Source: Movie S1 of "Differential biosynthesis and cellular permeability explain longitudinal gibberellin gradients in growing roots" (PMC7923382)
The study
The authors image a nuclear-localised fluorescent GA biosensor, nlsGPS1, in living Arabidopsis thaliana roots and combine it with mutants, chemical treatments and a mathematical model to ask what sets GA levels along the root.

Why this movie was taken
It tests whether the pH of the external medium affects how added GA4 builds up. A seedling root expressing nlsGPS1 grows in a RootChip microfluidic device under perfusion. Each object is a segmented nucleus in a 3D confocal view (2 µm z-steps), coloured by emission ratio (DxAm/DxDm), which reports bioactive GA. No colour key is shown; blue is presumably low and red high. Single panel. One stack every 5 min for 150 min: mock pH 5.7 (20 min), 50 nM GA4 at pH 5.7 (20 min), mock (30 min), 50 nM GA4 at pH 4.5 (20 min), mock (60 min). Solutions take about 10 min to reach the root chamber. No clock or scale bar is visible in the frames seen.

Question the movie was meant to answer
Does the biosensor ratio change during each GA4 treatment, where along the root, how fast, and does it differ between the two pH values?

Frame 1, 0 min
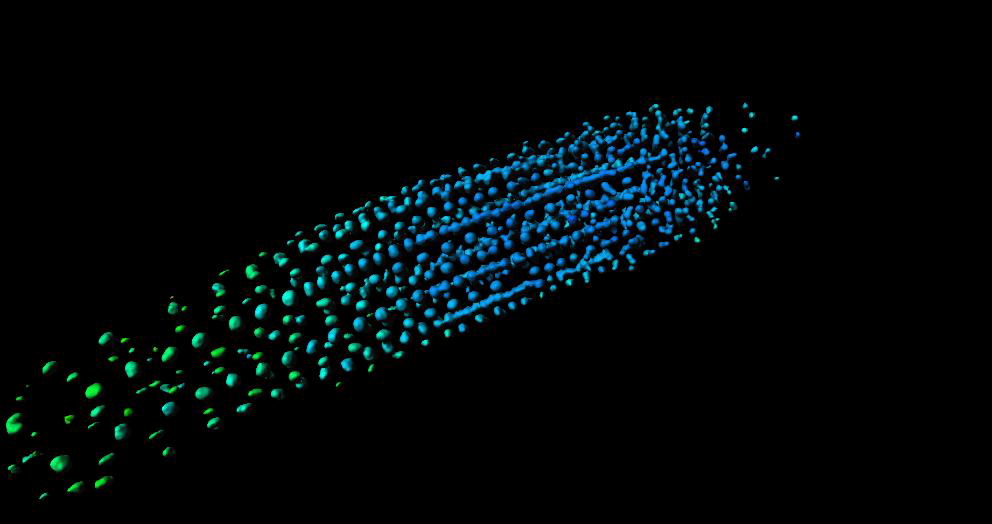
The root tip is sensing its own gibberellin, before any added GA4 can have arrived. Each nucleus carries nlsGPS1, a FRET sensor built from a GA receptor (GID1) and part of a DELLA protein; bioactive GA draws the two together and raises the emission ratio.

The growth zones can be read from the nuclei. In the division zone they are small and crowded in files, and some files merge into rods, probably because segmentation cannot separate tightly packed nuclei. Shootward, cells lengthen, so their nuclei spread apart, and they also look larger, as expected if these cells are endoreduplicating.

The ratio is low through the division zone and rises gradually into the elongating cells, where neighbouring nuclei still vary. This matches the endogenous GA gradient known from other work, attributed to local differences in synthesis, breakdown and permeability. Some outer nuclei at the tip, probably root cap, read slightly above the meristem.

The experiment asks how entry shapes this pattern. GA4 is a weak acid (pKa about 4): at pH 4.5 far more is protonated and can cross membranes passively than at pH 5.7, then becomes trapped as the anion in the near-neutral cytosol. Import carriers could also contribute, and GPS1 releases GA slowly, so washout may lag.

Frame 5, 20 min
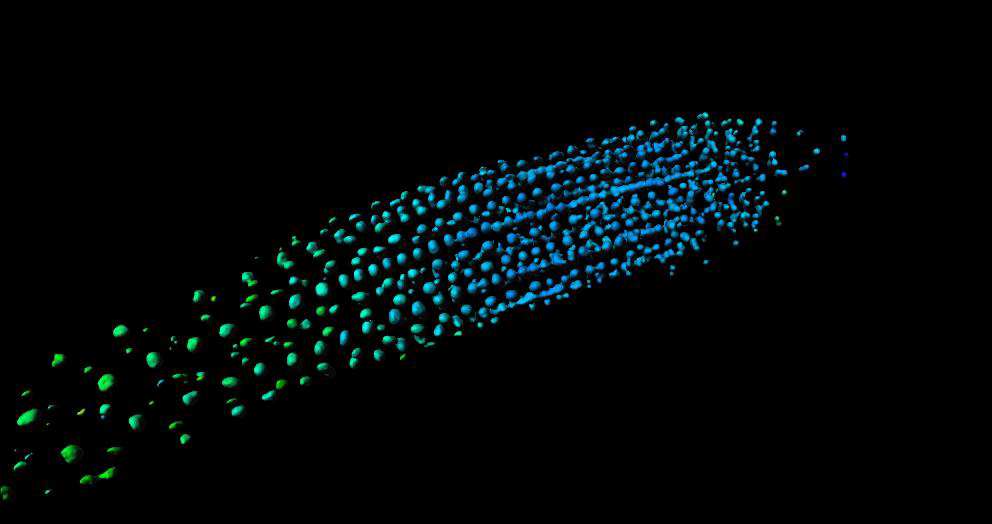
The root keeps elongating under mock medium while its endogenous GA gradient holds steady, which gives the baseline for the treatments. Tracked nuclei show where growth occurs: the most shootward ones advance only slightly, those further tipward advance progressively more, and the division zone and cap move about three to four times as far as the most shootward nuclei. Intervening cells are therefore lengthening and pushing the tip forward, probably through turgor-driven wall yielding; simple drift would carry all nuclei equally.

The nlsGPS1 ratio remains low in the division zone and higher in the elongating cells. Small ratio shifts among division-zone and cap nuclei are no larger than the variation between successive stacks, so they do not show GA changing. The overlap of higher GA with elongation fits GA's known role in removing growth-restraining DELLAs, but does not prove cause here.

GA4 is only now being switched in; with the roughly 10 min delay, it should reach the root near 30 min.

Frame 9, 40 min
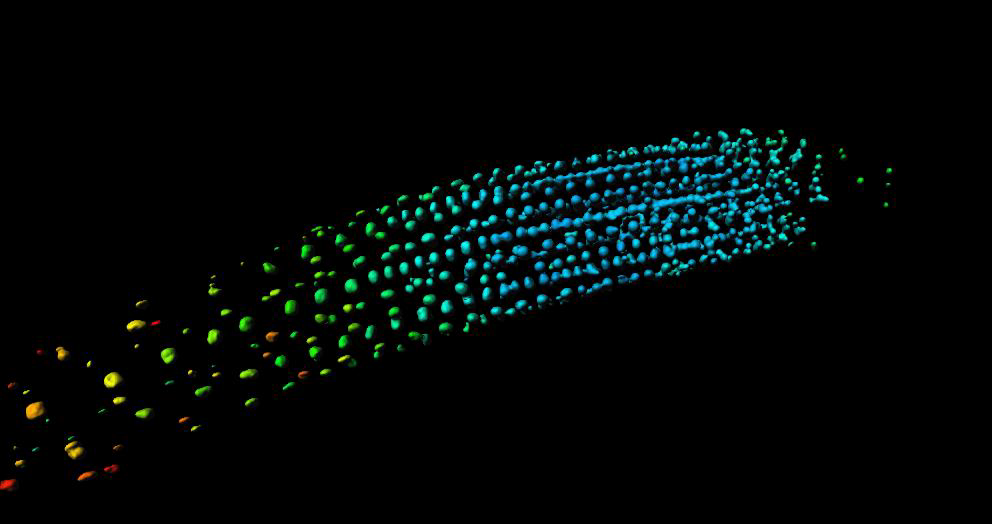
Added GA4 is now entering the root and reaching nuclei, but it accumulates unevenly. The nlsGPS1 ratio stays near baseline through 30 min, edges up in the elongating cells by 35 min and climbs steeply there by 40 min, as expected with the roughly 10 min delivery delay. Division-zone nuclei rise only slightly; cap and outermost tip nuclei rise somewhat more, consistent with direct exposure to the medium.

Mock and GA4 media share pH 5.7, so a change in external pH cannot explain the response. Only about 2% of GA4 is protonated at this pH, so passive entry should be limited and importers such as NPF3 may help. The larger rise in elongating cells suggests greater permeability or import there, though slower breakdown could contribute; surface exposure alone would not favour this zone.

The tip kept advancing much further than the shootward nuclei, so elongation continues, but no GA4-driven acceleration can be claimed. Mock is only now being switched back in, so GA4 should persist to about 50 min.

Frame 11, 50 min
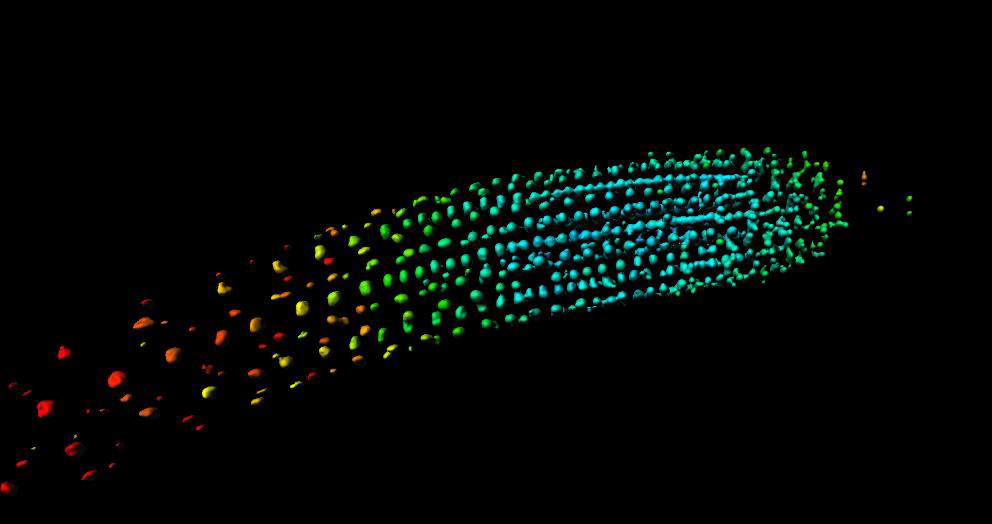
GA4 goes on building up throughout the root, and because the zones fill at different rates the endogenous gradient is being exaggerated rather than flattened. By 45 min the most shootward elongating nuclei reach the top of the displayed nlsGPS1 range, so any further rise there is hidden. Cells nearer the meristem climb through intermediate ratios by 50 min. The high-ratio boundary thus shifts tipward, but every zone rises in place, so this need not mean GA4 is travelling along the root.

The division zone now rises clearly, though modestly. Its outer nuclei and the cap lead while some interior nuclei lag, which suggests entry from the medium followed by slower inward movement. Since the exposed cap still stays below the elongating cells, contact with medium is not the main limit; permeability, import or breakdown must differ between zones.

The tip still advances further than the shootward nuclei, now also swinging sideways. Mock medium should only now be arriving, so this is uptake, not yet washout.

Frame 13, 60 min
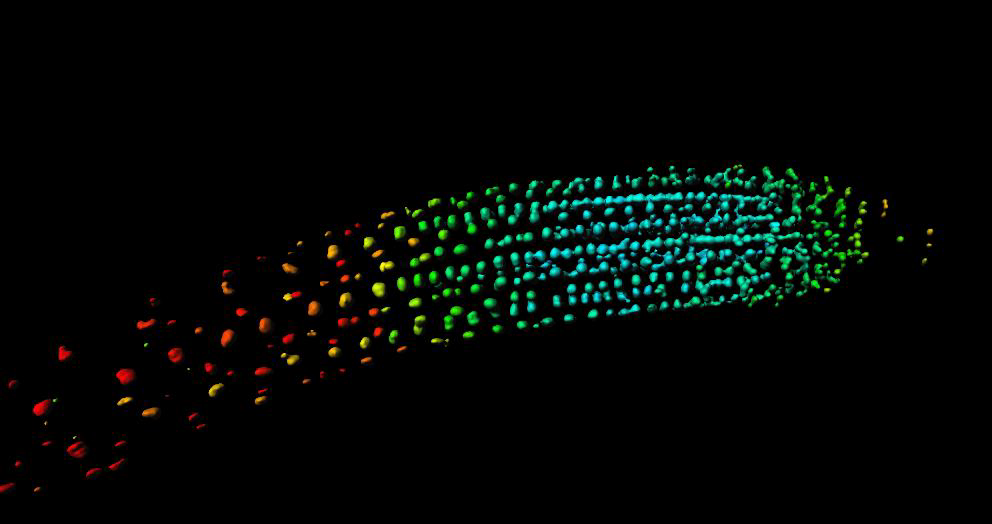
The root shows no sign of losing GA4, although mock medium should have been reaching it since about 50 min. Followed individually, partly filled elongating nuclei keep rising in nlsGPS1 ratio, several of them now approaching the top of the displayed range. The cap climbs clearly at both 55 and 60 min, and the division zone edges up while its interior stays lowest.

Continued rise in the cap, the tissue most exposed to the medium, suggests that GA4 does not leave cells quickly. Ion trapping of the anion in the cytosol would produce this, and cells may still be taking up GA4 left in the walls or chamber, or passing it inward. The sensor is another candidate: slow binding would make it lag behind GA4 already inside, and slow release would hide early loss.

Nuclei nearer the tip still advance furthest, so elongation continues. Because the ratio has not fallen, the pH 4.5 treatment may start from a raised baseline.

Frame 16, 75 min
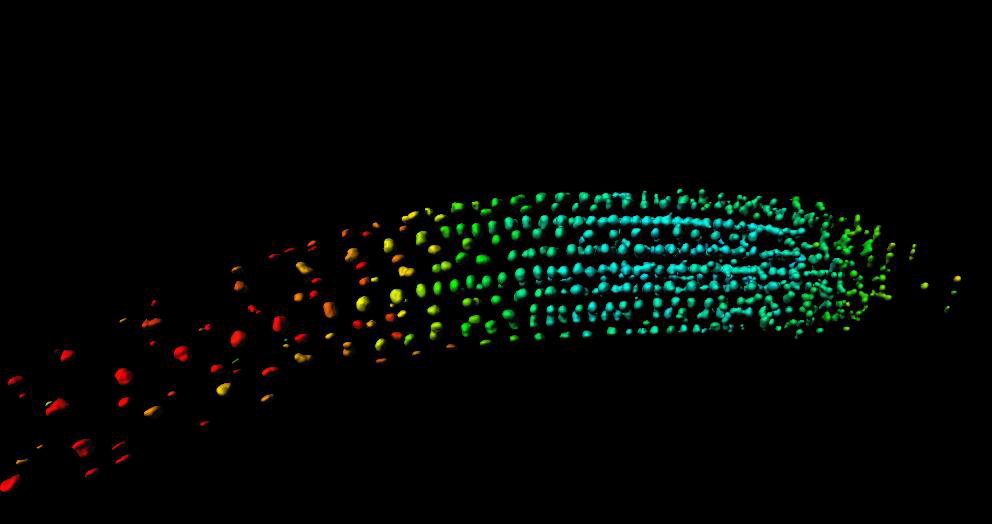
The root now largely holds the GA4 it has gained: after about 25 min of nominal mock exposure, its filling has slowed almost to a plateau. Followed individually, most intermediate elongating nuclei keep similar nlsGPS1 ratios or edge slightly higher, the more shootward ones toward the display limit. The division zone stays slightly raised without falling back. The cap also holds its raised ratio; its few outermost nuclei fluctuate between stacks but show no steady fall, so even the most exposed cells give no clear sign of loss.

Slowing soon after GA4 supply ends fits exhaustion of residual external hormone, with the last rise reflecting late entry or sensor lag. Ion trapping or slow sensor release could sustain the plateau; the frames cannot separate them.

Cells still elongate at their earlier pace: displacement increases progressively tipward, and the tip swings sideways. GA4 at pH 4.5 was switched in at 70 min but is due only around 80 min, so this raised state is its baseline.

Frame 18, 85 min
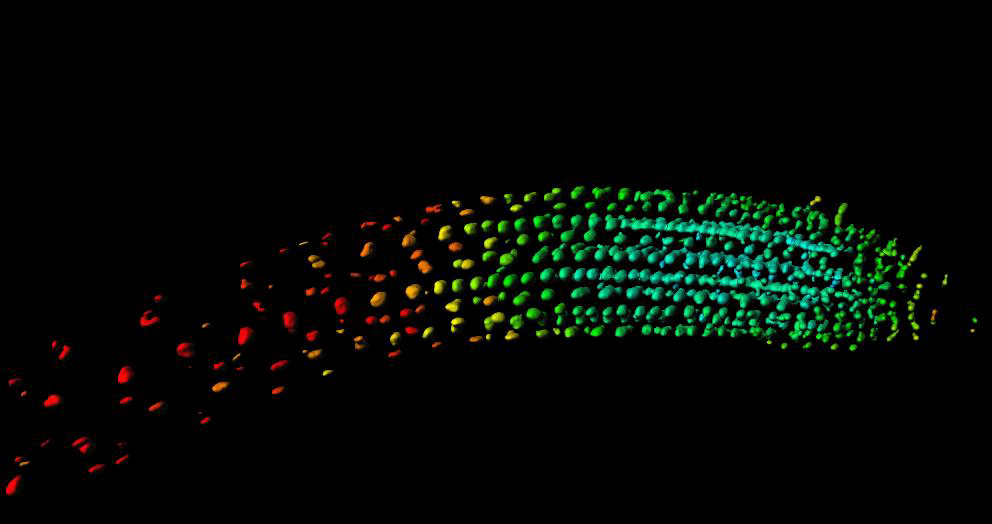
GA4 supplied at pH 4.5 appears to be entering the root, while the acidic medium has sharply accelerated its elongation. The nlsGPS1 ratio holds its plateau through 80 min, then steps up by 85 min, clearly in elongating nuclei still within range, modestly in the outer division-zone files and barely in interior ones.

A roughly tenfold larger protonated fraction would favour passive entry even where importers are scarce. A companion root given pH 4.5 medium without GA4 shows only a small ratio shift, about 3% of the displayed range in the division zone. Acid alone is therefore a poor explanation for the elongating cells, but the division zone's small step is not yet decisive.

Elongating tissue stretches roughly five times as much in this 5 min as in any earlier one, carrying the tip about three times as far, while the shootward nuclei barely move. The acid-only root accelerates in the same way, so acid rather than GA4 is the likely cause, probably by loosening cell walls; in other work, root growth rate falls and recovers as medium pH is raised and lowered (PMC13384898). The nuclei also look larger, perhaps from altered signal or segmentation.

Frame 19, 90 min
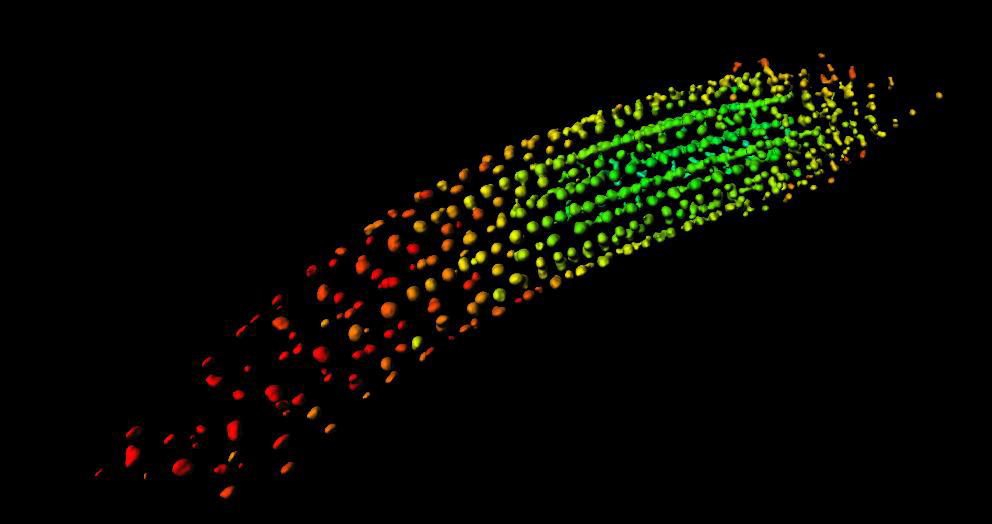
GA4 is now pouring into the whole root at pH 4.5, including the division zone that resisted it at pH 5.7. Within 5 min nearly every nucleus still within range steps up in nlsGPS1 ratio. The division zone makes its largest single step so far, about twice its entire rise at pH 5.7. The cap and outermost files lead, the meristem files between follow, and small interior nuclei stay lowest. This outside-to-inside order points to entry from the medium followed by inward movement; a companion root in acid without GA4 shows no rise of this size.

The first treatment steepened the contrast between zones; this one narrows it, with cap nuclei now matching many elongating cells, although saturation hides any shootward rise. Roughly a quarter of GA4 should be protonated, so passive entry probably bypasses the transport limit in the division zone.

The whole visible root has pivoted by about 20°, moving even shootward nuclei. Spacing along the root still shows elongating tissue stretching several times faster than before the acid, which may have helped to swing it. Mock is being switched in but is due only near 100 min.

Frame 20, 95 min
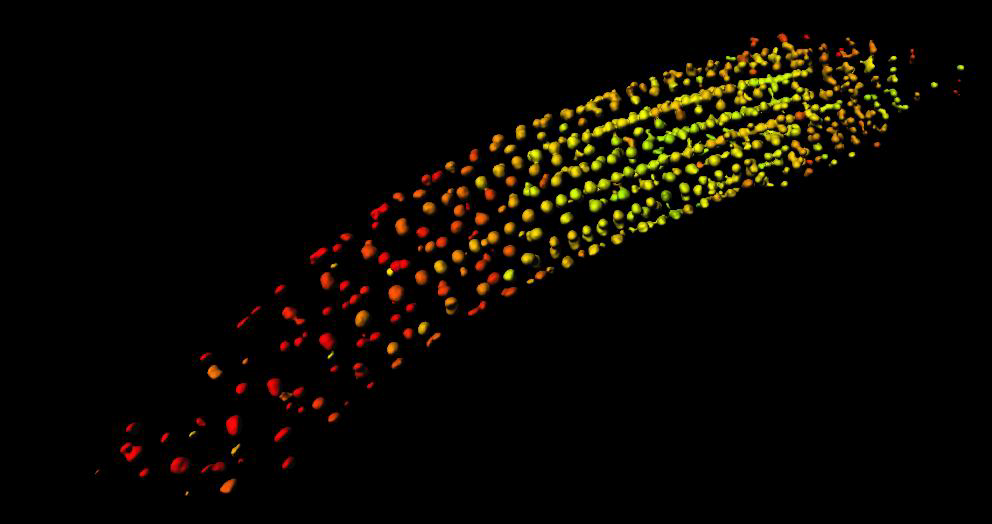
GA4 keeps flooding the division zone at pH 4.5, now mainly by reaching its interior. This step is about half as large as the one at 85-90 min, yet it roughly equals the zone's whole rise during the pH 5.7 treatment. Outer files still read highest, but interior nuclei that lagged at 90 min have risen more, so hormone is probably moving inward past the surface layers. Much of the remaining contrast with the elongating cells has gone, though saturation hides part of theirs.

A direct acid artefact is unlikely to account for this: a companion root held in pH 4.5 medium without GA4 shifts by only about 3% of the displayed range in the division zone and drifts back. Altered GA4 handling by acid-stressed cells remains possible.

Neighbours within a file now differ more, and a few distal cap nuclei read lower; this could be uneven uptake or noisier signal. Elongating tissue still stretches about five times as fast as before the acid, so the growth response continues alongside an upward swing of the tip. Mock should arrive near 100 min.

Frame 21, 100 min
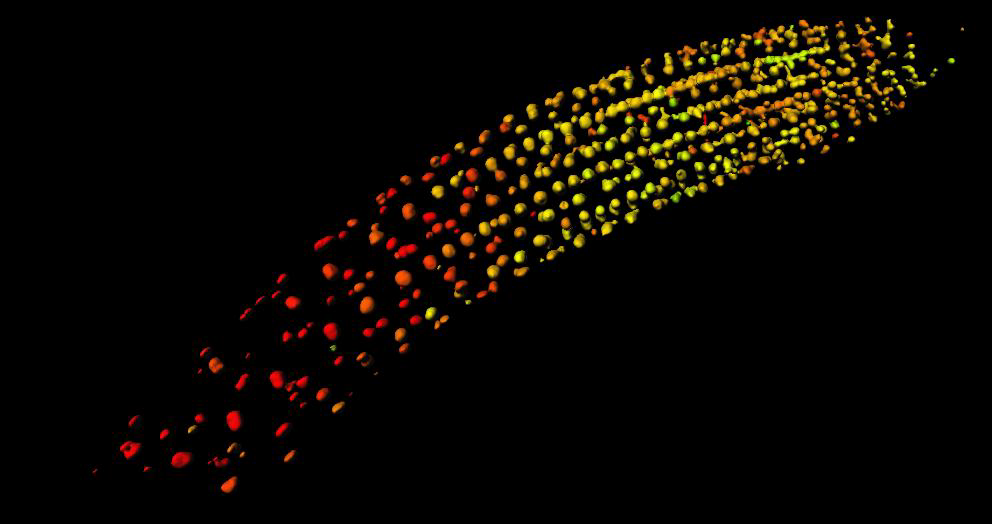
The division zone keeps gaining GA4, but more slowly, as the pH 4.5 supply reaches its expected end. Many interior nuclei that lagged at 95 min rise to the level of the outer files, and stretches of several files near the tip go higher still. The step is smaller than at 90-95 min, and the outer files and cap change little overall. Slowing entry as cells fill, or a sensor nearing its limit in some cells, could explain this.

Filling is also patchy: the tipward stretch of one file stays lower than the stretch just shootward of it and than neighbouring files, and the shootward part of the division zone now reads below several tipward files. Cell type, depth or GA breakdown may matter once pH eases entry, but merged nuclei take a single averaged ratio, which can make such boundaries look sharper than they are.

Most shootward nuclei remain at the display limit. Elongating tissue is still stretching about four times as fast as before the acid, as expected while acidic medium still surrounds the root. Mock is due only about now, so washout remains untested.

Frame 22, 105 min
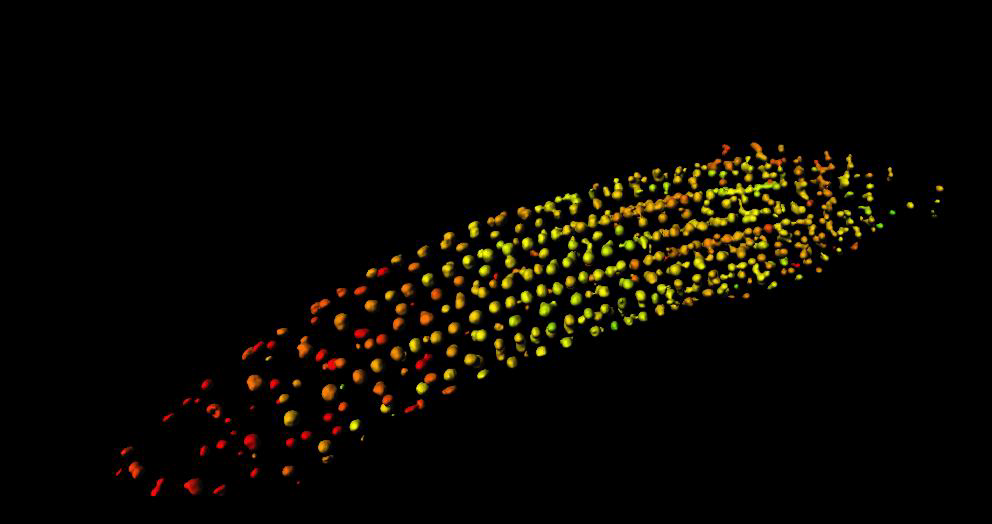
The root has stopped filling, and its ratio slips slightly in most zones about when pH 5.7 mock should be arriving. Several intermediate and large shootward nuclei that were near the top of the nlsGPS1 range now read lower, and the shootward division zone dips by about 3% of the displayed range. Meristem files closer to the tip, and much of the cap, stay raised.

Nothing like this followed the first treatment. GA4 breakdown or export could outpace uptake in elongating cells, but nlsGPS1 releases GA slowly. The return to pH 5.7 could itself contribute: in a companion root without GA4, acid raised the ratio by a similar few percent, although restoring pH 5.7 there gave no sharp fall. The root has also pivoted back, so altered optical depth or segmentation may matter.

The low stretch of one file and its higher neighbours keep their differences despite the movement, so the patchiness is not a single-stack flicker. Spacing along the root shows that elongating tissue was still stretching about four times as fast as before the acid, so the acid growth response lasts until about this stack.

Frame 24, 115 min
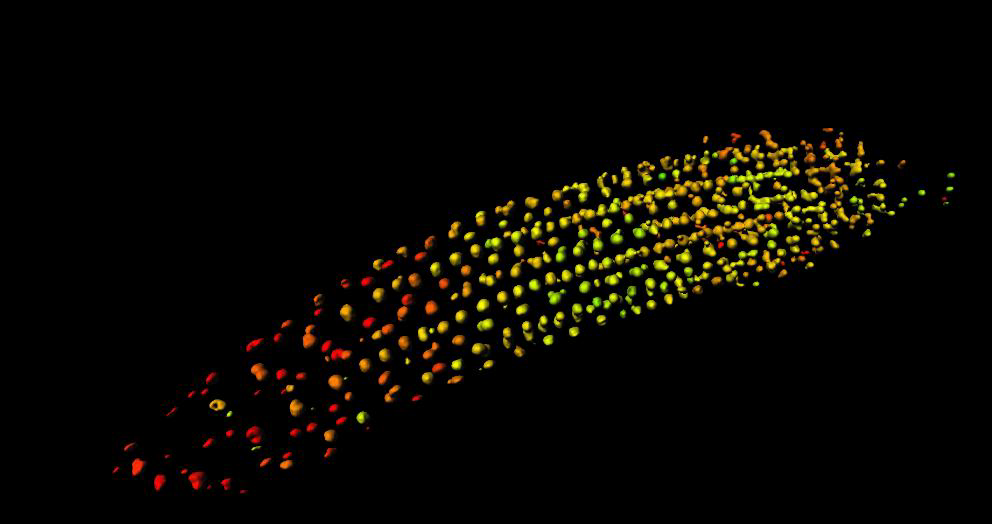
The root retains most of its GA4 after about 15 min of expected pH 5.7 mock, and its acid growth spurt has ended. Most division-zone nuclei stay at about twice the ratio level they had before the pH 4.5 pulse on the displayed scale, with only changes of 1-2% of the range between stacks. The shootward division zone reads slightly below the files tipward of it, and the low stretch of one tipward file stays low. A few distal cap nuclei drop somewhat but remain far above their starting level.

Slow loss is expected if cytosolic GA4 is trapped as the anion, leaving breakdown, export or dilution by growth to remove it; slow sensor release would hide some decline.

The small fall seen at 105 min has not grown. Many intermediate elongating nuclei keep the slightly lower ratio, while the most shootward edge back toward the display limit, so it looks like a single small step rather than progressive washout.

Elongating tissue now stretches at about its pace before the acid. This slowing on return to pH 5.7 supports acid, rather than retained GA4, as the cause of the spurt.

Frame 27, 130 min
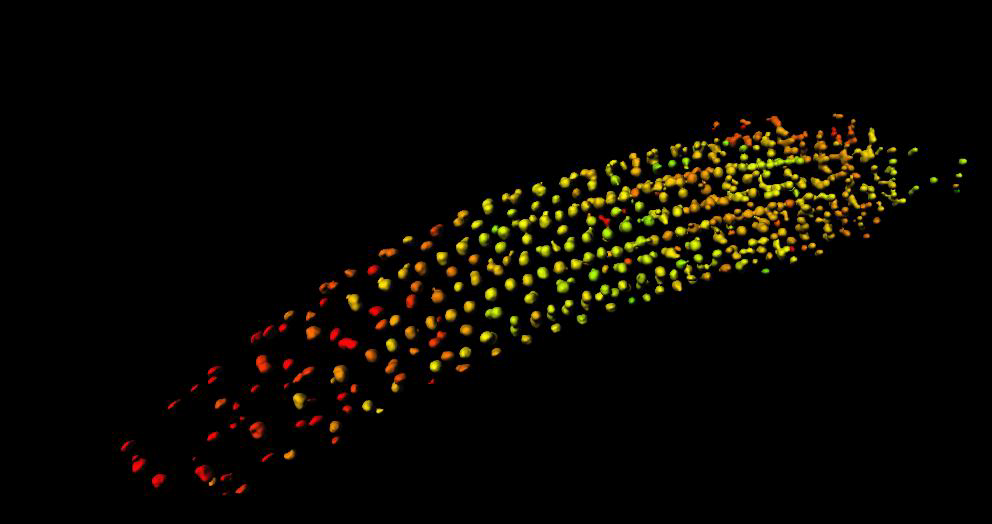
The root is holding the GA4 it took up, with no clear loss after about 30 min of expected pH 5.7 mock, but it now elongates more slowly than before the acid pulse. Most meristem files and much of the cap keep their raised nlsGPS1 ratios, and the most shootward elongating nuclei stay near the display limit; intermediate ones shift both ways with a slight downward lean. The distal cap nuclei rise and fall between stacks, so they are not evidence of GA4 loss.

Retention fits anion trapping with little export or breakdown, but the sensor's slow reversibility makes it poor at reporting depletion (PMC11449061). GA4 that entered readily at pH 4.5 should leave slowly, since little is protonated inside the cell.

The ratio profile dips in the shootward division zone, between higher tipward files and elongating cells. Cells passing through there may import less or break down more GA4; the frames cannot say which.

Elongating tissue stretches at roughly half its starting pace, although GA4 stays high. Recovery from the acid-driven spurt or handling stress could explain this; retained GA4 is clearly not sustaining faster growth here.

